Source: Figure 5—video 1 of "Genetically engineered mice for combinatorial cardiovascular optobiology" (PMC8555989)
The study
The authors made 21 mouse lines that express light-activated effectors or calcium sensors in chosen cell types, mainly cardiovascular, and tested that these work in tissue.

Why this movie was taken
It is a functional test of the Acta2BAC-Optoß2AR_IRES_lacZ line, in which smooth muscle expresses Optoß2AR, a light-activated chimeric ß2 adrenergic receptor that signals through cAMP. An isolated artery (mid-cerebral or mesenteric; which one is not stated) was cannulated on glass pipettes, pressurized in a myograph chamber, kept in the dark or under red light, and stimulated with blue light (473 nm in the Methods) on an Olympus FV1000 microscope. Arterial diameter was measured from such image stacks. There is one panel, in false colour on black; the colour scale and the source of the signal are not stated, and no calcium sensor is mentioned. The printed clock runs from 00:00:00 to 05:00:56, probably minutes:seconds:hundredths (about 5 min), but its units are not given. No scale bar is visible, and the time of the light stimulus is not marked in the two frames seen.

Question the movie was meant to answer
Does the diameter of the artery change when Optoß2AR in its smooth muscle is activated by light, and if so how and over what time?

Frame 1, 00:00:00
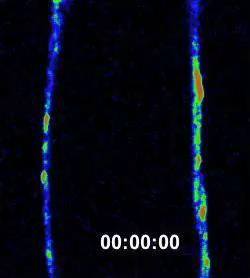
The artery is held open by internal pressure and cut optically near its midplane, so its two walls appear as thin bands on either side of a dark lumen. Smooth muscle cells wrap around such a vessel, and their shortening sets its diameter. In arteries generally, calcium-calmodulin activates myosin light chain kinase, and phosphorylated myosin pulls against the pressure to give tone, while myosin phosphatase opposes it. Native ß2 receptors relax the muscle through Gs, cAMP and protein kinase A, which lower calcium, partly by opening potassium channels, and favour the phosphatase.

Here the muscle carries Optoß2AR, so blue light should raise cAMP without any agonist. If that pathway works, the muscle should let go and the walls should move apart, provided the artery has tone to lose.

At the start, the lumen is wide and continuous, slightly narrower toward one end, with no local spasm or collapse. One frame cannot show how much tone the muscle holds; this width is the baseline. The bright patches along the walls probably mark cells or matrix that fluoresce more strongly, but with no stated calcium sensor they cannot be read as calcium activity. Whether the receptor is already activated, perhaps by the imaging light itself, is also unknown.

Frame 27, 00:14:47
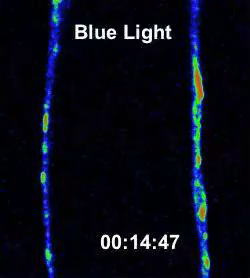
The smooth muscle was already giving way very slightly before blue light is announced at 00:14:47. The artery widens by roughly 0.2 to 0.3% over this interval, nearly all through the wall with the smaller bright patches, while the opposite wall holds its place. There is no vasomotion, the rhythmic constriction seen in some arteries, and the patches keep their places along the walls.

The baseline is therefore nearly flat but not quite settled. Slow passive creep under pressure could do this, and so could a little Optoß2AR activation by the scanning light. The wall signal also fades by a few percent, probably bleaching, which could slightly shift where the walls appear. How much active tone remains to be lost is unknown.

From other work, Gs coupling and cAMP production usually take seconds to a minute, and myosin dephosphorylation and relaxation take longer. Because the artery is already creeping, light-driven relaxation should show as a step or a clear change of pace, not merely as further widening.

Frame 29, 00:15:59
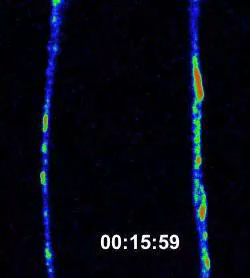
The artery gives a small outward step as the light label passes. The lumen is about 0.2% wider than just before, almost entirely because the wall with the smaller bright patches shifts outward while the opposite wall stays put. The change is only a little larger than frame-to-frame jitter, so it hints at a response without proving one, and there is no early constriction.

What it means depends on the clock. Its steps are regular only if the last field rolls over at 60, which argues against the hundredths suggested in the background. The interval is about 1.2 s if that field counts sixtieths of a second, or 72 s if it counts seconds. In cultured cells, opto-ß2AR raises cAMP with a time constant of about 0.9 min (PMC4588095), so a cAMP-driven relaxation could hardly show in 1.2 s but could begin within 72 s. A nudge to the vessel or a brief interruption when the light was delivered could also make a step.

The "Blue Light" label has gone, but that alone does not show whether illumination ended.

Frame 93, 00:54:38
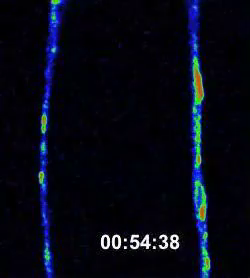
The artery keeps yielding steadily, so the lumen is about 1% wider than just after the light. Most of this is one wall creeping outward while the opposite wall ends nearly where it began. A sideways slip of the whole vessel would carry both walls the same way, which fits the narrower end better than the middle, so some drift is mixed in.

The smooth muscle may be letting go, but the pace is only slightly faster than the creep already present before the label, about 0.025% against 0.020% per second if the last clock field counts sixtieths of a second. Apart from the small step at the label, the light has not sharply changed the artery's behaviour. On that clock the interval spans about 39 s, which suits a relay from cAMP through protein kinase A to falling calcium and myosin dephosphorylation, with pressure stretching the wall as force falls. None of those steps is visible, and a continuation of the earlier creep could look much the same. Continued widening on both sides would strengthen the case for dilation but not, by itself, for Optoß2AR.

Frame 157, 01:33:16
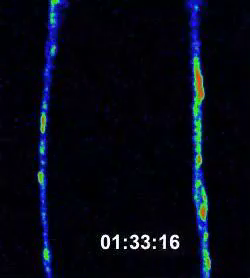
The smooth muscle appears to be slowly lengthening around the vessel, because both walls have now moved outward, each by a little, and the lumen is roughly another 1% wider. The widening runs along the visible length, narrower end included, with no sudden step. Sideways drift would carry both walls the same way, so this opposed movement makes true dilation more likely than in the previous interval, when mainly one wall moved. The bright patches keep their spacing along each wall, so the artery is widening without obvious lengthening, as expected when circumferentially wrapped muscle loses force.

If the last clock field counts sixtieths of a second, about 78 s have passed since the light label. That pace suits a cAMP-driven loss of myosin force, with pressure doing the stretching. The link to Optoß2AR remains an inference: slow passive creep or a slight focus shift could still contribute, and such a small gain probably means weak activation or little tone to release.

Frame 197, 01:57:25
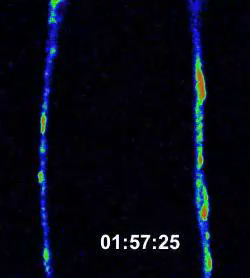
The smooth muscle is probably still yielding to the pressure: the artery has widened by roughly another 1%, or about 3% in total since the light label. Nearly all of this interval's movement is in the wall with the larger bright patches, which crept outward gradually, while the opposite wall held its place. Rigid drift cannot change the distance between the walls, so symmetrical dilation plus a slight sideways slip could look like this, as could one side being more compliant or less restrained. The patches keep their spacing along both walls, so the artery is not visibly stretching lengthwise.

If the last clock field counts sixtieths of a second, this is about 24 s of change and 103 s after the label. Widening that continues without a plateau fits a slow fall in myosin force under sustained cAMP signalling, but neither is measured here. Passive creep or a small focus shift remains possible. The muscle shows no recovery of tone yet.

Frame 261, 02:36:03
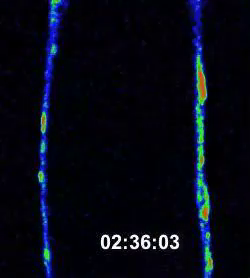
The artery finishes widening in this interval, and the muscle then holds a new length. The lumen gains roughly another 0.4%, reaching about 3.5% more than before the light, and the gain is over by about 02:11. Both walls end displaced in the same direction, but the wall with the larger bright patches moved outward about three times as far as the opposite wall moved inward. Dilation and sway of the whole vessel are therefore mixed, and sway is a likely part of the lopsided movement in the previous interval too.

If the last clock field counts sixtieths of a second, the widening stops nearly 2 min after the label and the new width has lasted about 25 s. Remaining muscle force and stretched elastic fibres probably balance the pressure again, perhaps because cAMP production is matched by phosphodiesterase breakdown or because little tone was left to lose. Passive creep would usually slow gradually, whereas this widening kept its pace and then stopped fairly abruptly, which fits simple creep less well without excluding it. The walls have not drawn back together, so there is no visible recovery of tone.

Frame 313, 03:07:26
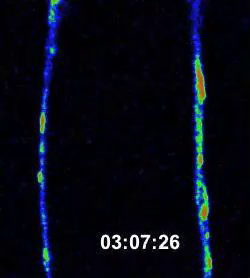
The smooth muscle is holding its new length, so the artery stays on a plateau about 3.5% wider than before the light. Both walls slipped together by a small, similar amount, in the direction opposite to the previous interval's sway. Their separation therefore stayed within jitter. That shared movement supports reading the lopsided wall movements as partly sway of the whole vessel, not a one-sided muscle response.

If the last clock field counts sixtieths of a second, this covers about 31 s and ends about 173 s after the label, so the plateau has lasted a little under a minute. Remaining muscle force and stretched elastic fibres probably balance the pressure. The walls have not drawn back, which fits cAMP signalling that is still sustained or decaying slowly, or little tone left to release. Passive creep that has run its course would also leave the vessel wider. A return toward baseline would argue against irreversible creep and for a reversible change in muscle tone.

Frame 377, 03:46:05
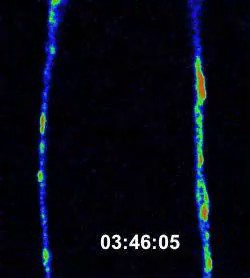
The smooth muscle is still holding the length it reached on the plateau, so the artery stays about 3.5% wider than before the light. The walls end almost where they began, after a slight shared sway that left their separation unchanged, and most patches kept their positions along the walls.

If the last clock field counts sixtieths of a second, this adds about 39 s, ends about 211 s after the label and makes the plateau about 95 s long. A steady, ongoing creep would have kept widening the vessel, so that explanation is weaker, although creep that stopped still fits. If Optoß2AR caused the widening, the muscle has not yet rebuilt the lost force. Either cAMP signalling persists, perhaps because illumination continues or the receptor switches off slowly, or cAMP has fallen and myosin force is lagging behind. In cultured cells, cAMP fell with a time constant of about 0.85 min after a short pulse to opto-ß2AR (PMC4588095), so on this clock a brief pulse alone should have largely decayed. The diameter alone cannot separate these.

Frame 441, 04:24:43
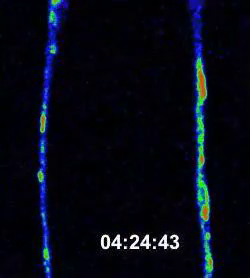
The artery widens again, by a little under 0.5%, so its smooth muscle has yielded slightly further and not regained tone. The gain comes from about 04:00 to 04:20, after a flat stretch, and lifts the total to about 4% over the pre-light width. The wall with the larger bright patches moves outward, while the opposite wall slips the same way by only about a third as much, so sway of the whole vessel is mixed with a real increase in separation. The widening appears along the whole visible length.

If the last clock field counts sixtieths of a second, this second rise takes about 20 s and begins nearly 4 min after the label. A brief cAMP pulse followed by prompt rebuilding of myosin force does not predict it. Further loss of tone, a small rise in the pressure the wall carries, or a slight focus shift that brings the cut nearer the vessel's widest plane could each do it. No new light label appears. Without a return toward baseline, or a control artery lacking the receptor, the widening cannot be assigned to Optoß2AR alone.

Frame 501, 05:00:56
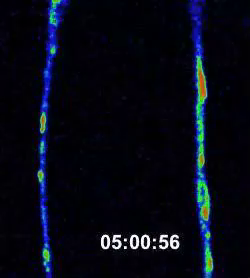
The smooth muscle keeps its new length to the end of the recording, so the artery finishes about 4% wider than before the light. Neither wall moves beyond jitter, and the patches stay in place along both walls. Small changes in their brightness are flicker, not evidence of calcium activity.

If the last clock field counts sixtieths of a second, this adds about 36 s and ends about 286 s after the label. The whole course is then a slow dilation over nearly 2 min, a flat stretch of a little under 2 min, a small second rise and a final hold, with no visible return of tone. That course could reflect Optoß2AR raising cAMP and lowering myosin force until stretched elastic fibres and any remaining tone balance the pressure. The modest size probably reflects little starting tone or weak activation. But slow widening was already present before the label, and the artery never narrows again, so passive creep or a small focus shift remains possible. Blue light can also relax arteries that carry no optogenetic tool (PMC5979753). A maximal dilator and a receptor-free control given the same light would help separate these.

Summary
Smooth muscle wrapped around this pressurized artery sets its diameter by pulling against the internal pressure. Optoß2AR should let blue light raise cAMP in that muscle, lower myosin force and let pressure widen the vessel. The clock is regular only if its last field rolls over at 60. The notes mostly use minutes:seconds:sixtieths; hours:minutes:seconds also fits and would make every time 60 times longer.

Before the blue-light label at 00:14:47 the artery was already widening very slowly, by roughly 0.2 to 0.3%. At the label it made a small step of about 0.2%, then widened at a pace only slightly faster than before, by about 1% at 00:54:38 and 3% at 01:57:25 since the label. It levelled off about 3.5% wider near 02:11, held that width until about 04:00, gained a little under 0.5% more by about 04:20 and ended about 4% wider. Most wall patches kept their spacing, so there was no clear lengthening. Tone did not return by 05:00:56. cAMP, calcium and myosin force were not measured.

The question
Partly answered. The artery ends about 4% wider, most of it gained within 2 min of the label on the sixtieths clock, and stays dilated. The frames at 00:00:00 and 00:14:47 show the slightly creeping baseline, 00:54:38, 01:57:25 and 02:36:03 the widening, and 03:46:05 and 05:00:56 the sustained state. The direction fits relaxation through Optoß2AR and cAMP.

The cause is not settled. The feature closest in time to the light is the small step, and the slow widening began before it. If the pre-light pace had simply continued, it could account for more than half of the rise to 02:11, although that estimate rests on a short baseline. In the paper's companion movie of a CatCh2 artery, the baseline is flat and the vessel narrows by about 4% within one image of the light label, about 10% in all, then largely recovers, so the assay can show a sharp, reversible response. Here nothing so abrupt occurs. Blue light also relaxes mouse arteries without any optogenetic tool (PMC5979753), and arterioles in the naive mouse brain (PMC5290324). Passive creep or a focus shift could contribute, and this movie includes no receptor-free artery or maximal dilator.

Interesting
1. The artery did not regain tone for about three minutes after most of the widening. In cultured cells, cAMP raised by a 5 s pulse to opto-ß2AR falls with a time constant of about 0.85 min (PMC4588095), so on the sixtieths clock a brief pulse alone explains this poorly. Illumination, including the scanning light, may have continued, myosin force may recover slowly, or the change may be passive. I am confident of the persistence, not its cause. Timed light pulses with a cAMP sensor, followed by a constrictor, would help separate these.

2. The widening started before the label and resumed once, near 04:00, without a new label. Scanning light that partly activates the receptor, or slow creep, could explain the early part; a pressure or focus change could explain the late rise. I am confident of both movements and unsure of their causes. Longer dark baselines, and the same scan on a receptor-free artery, would test this.

3. The visible length widened together, with no local bulge or vasomotion. Uniform illumination could do this alone, or gap junctions could coordinate the muscle. I am fairly sure of the uniformity and unsure of any coupling. Lighting a short segment, with and without gap-junction block, would show whether dilation spreads.

